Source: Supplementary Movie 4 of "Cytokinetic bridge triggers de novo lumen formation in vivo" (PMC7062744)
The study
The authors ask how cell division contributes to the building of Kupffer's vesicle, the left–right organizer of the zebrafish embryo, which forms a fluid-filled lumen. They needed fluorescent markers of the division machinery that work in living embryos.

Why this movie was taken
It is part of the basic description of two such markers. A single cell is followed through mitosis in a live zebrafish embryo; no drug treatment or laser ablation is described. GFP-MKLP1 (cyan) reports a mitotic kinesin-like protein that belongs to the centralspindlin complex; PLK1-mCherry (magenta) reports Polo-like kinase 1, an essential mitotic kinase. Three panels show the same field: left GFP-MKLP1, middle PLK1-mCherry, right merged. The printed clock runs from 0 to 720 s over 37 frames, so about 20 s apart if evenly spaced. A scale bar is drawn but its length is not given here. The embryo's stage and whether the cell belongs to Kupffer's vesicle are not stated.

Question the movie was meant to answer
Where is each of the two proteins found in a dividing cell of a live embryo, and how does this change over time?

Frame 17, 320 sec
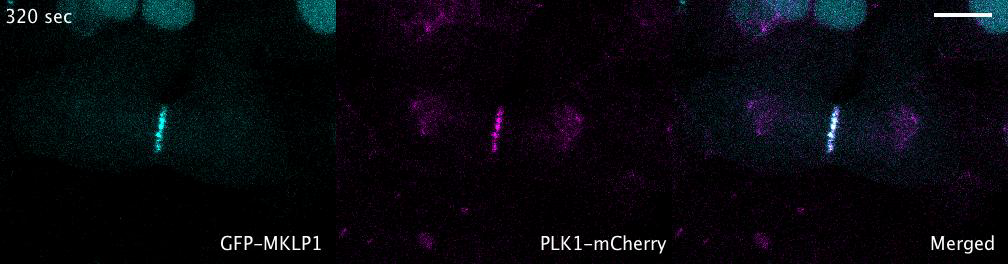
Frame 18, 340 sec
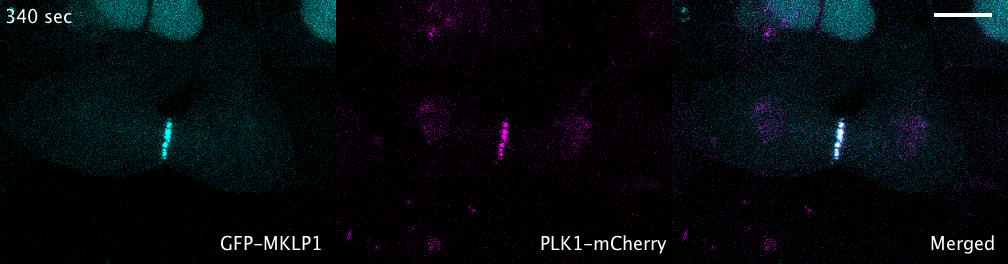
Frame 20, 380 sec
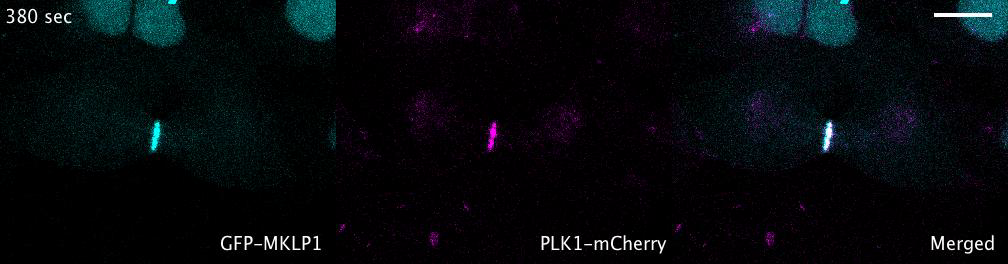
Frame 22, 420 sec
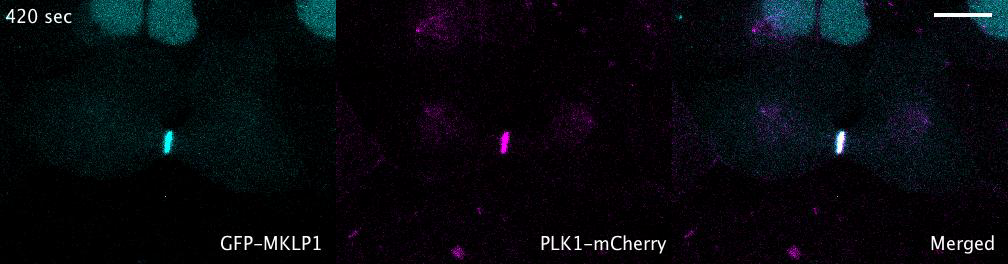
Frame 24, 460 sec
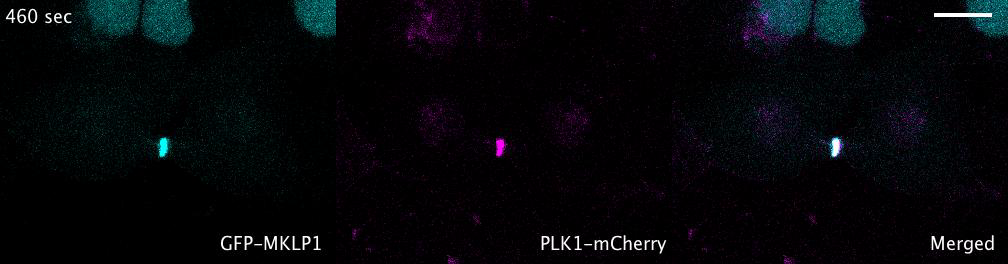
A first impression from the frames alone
One-sided furrow carries the centralspindlin/PLK1 array off the spindle axis, so the midbody forms beside the opposite cell margin. Seen: the notch facing the MKLP1-rich neighbouring nuclei appears first and goes deepest. The MKLP1 row loses length mainly at that end. The array starts almost on the chromatid axis around 240-320 s and ends clearly displaced from it, next to the opposite margin. At 240 s, before obvious ingression, the row already seems nearer that opposite margin, so an eccentric spindle could bias the outcome. Known: polarised epithelial cells often furrow asymmetrically and place the midbody toward the apical side, and bridges can mark sites of lumen formation. Inference: the cell may be positioning its bridge toward a future apical or lumenal surface. Neighbour adhesion or spindle eccentricity are alternatives. The eccentric-start idea is not in the notes and could explain the bias without polarity cues.

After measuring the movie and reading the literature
One-sided cleavage furrow pushes midbody off centre
In one live zebrafish embryo cell the cleavage furrow cuts in mostly from one side and sweeps the midzone proteins across, so the midbody forms near the opposite edge; this lopsided kind of division is already well known in animal epithelia and embryos.

The limits come first. This is one cell, in projection, with no membrane, myosin or polarity marker. Why it divides as it does cannot be tested here.

What is seen is clear. Positions were measured against the line joining the two chromatin masses, so rigid drift cannot mimic the effect. When the GFP-MKLP1 row has formed, its centre lies 3.8±0.6 px from that line; the final midbody lies 32.0±2.8 px away. The end of the row facing the MKLP1-bright nuclei moves about 42 px and crosses the line. The other end moves about 10 px outward. The furrow tip on the bright-nuclei side travels about 70 px, the opposite tip about 12 px. Raw frames agree. Two results soften this. The far side does indent, from about 240 to 380 s, so asymmetry lies in depth more than in onset. And in plain image coordinates the ratio falls to about 65:28 px, because the chromatin line itself moves about 11 px the other way.

The reader's eccentric-spindle idea gains little. At 240-280 s the margins are equidistant from the spindle line (-51/+50 px) and the row is about 5 px off it, some 15% of the final offset. In its favour, the row's ends lie nearer the far margin at 240 s (40 versus 22 px). Metaphase gave no verdict.

One other movie can be compared. In Movie 5, a labelled KV cell, bridge offset over daughter separation rises from about 0 at 0-2 min to 0.19-0.24 at 6 min and 0.34-0.38 at 16 min, toward the rosette centre; the main movie goes from 0.03 to 0.21. So 2 of 2 measurable divisions start centred and end eccentric. Later displacement in Movie 5 is folding of the daughters, not furrowing. Movie 6 is probably the same division; Movies 3 and 8 cannot test it.

One-sided ring closure is the best account (about 0.8). That it aims at an apical or lumen side is plausible for Movie 5 and unproven for the main-movie cell. Adhesion to the far neighbour would look the same. An oblique section is unlikely, as the legend says maximum projection.

The paper prints this cell in Supplementary Fig. 2d without remark, shows lumen-facing bridges in Fig. 3, cites lumen-directed furrowing in kidney cultures, and draws an even furrow in its model. Basal-to-apical ring closure is reported in zebrafish surface epithelium (PMC8034978) and midzone sweeping in C. elegans (PMC6983721). This is a further example of a known behaviour. The open question is whether the side of closure predicts bridge side in KV, scored in three dimensions over many divisions.

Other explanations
1. Eccentric spindle as main cause (about 0.15). For: array about 5 px off the line and nearer the far margin at 240 s. Against: margins equidistant from the spindle line then; about 85% of the offset comes later. Metaphase test gave no verdict.
2. Daughters and nuclei move while the bridge stays put (about 0.3 as an important contributor). For: in image coordinates the chromatid line moves up about 11 px and the array down about 17 px, so about 40% of the separation is nuclear movement; Movie 5 later folds in this way. Against as sole cause: in image coordinates too, the upper edge travels about 65 px against 28 px.
3. Section or tilt artefact (about 0.1). Against: Supplementary Fig. 2d calls the sequence maximum projections and the array stays a thin line. Asymmetry in depth cannot be measured.
4. Far-side adhesion or confinement holds that cortex (about 0.3, compatible with the best explanation). No marker tests it.

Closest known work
Nearest: PMC8034978 (opened): zebrafish surface epithelium; cytokinetic rings progress basal to apical 'as in other vertebrate epithelia'. Same species and geometry; differs in a known apical side and no centralspindlin array followed.
PMC6983721 (opened): C. elegans AB division; asymmetric furrow (asymmetry parameter 21.6) sweeps the midzone against the EMS cell. Same event; different organism, marker there Aurora B.
PMC12013513 (opened): calls unilateral closure frequent; anillin mechanism in the worm zygote.
PMC5715026 (opened): kidney cells; IFT88 loss makes furrows asymmetric and shifts the lumen; there asymmetry is the defect.
PMC12148018 (opened): KV bridges point to the rosette centre; no furrow asymmetry in the passages read.
PMC5177604 (abstract only): local ECT2 targeting gives unilateral furrows.
PMC7062744 (source, opened): bridges placed at the future lumen.
Left as new: only the numbers, that is, the near end of the MKLP1/PLK1 array doing nearly all the travel in one cell.

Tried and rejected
Metaphase spindle eccentricity from the faint GFP outline: threshold-dependent, no verdict. Drift by phase correlation: meaningless values, discarded. Micrometre scale: movie bar is 58 px and the Supplementary Fig. 2d legend gives 5 µm for its own bar; I could not tie the two, so values stay in pixels. Movies 3 and 8 as controls: not usable. Searches for fly and Xenopus epithelial examples did not return the expected papers; none is cited from memory.

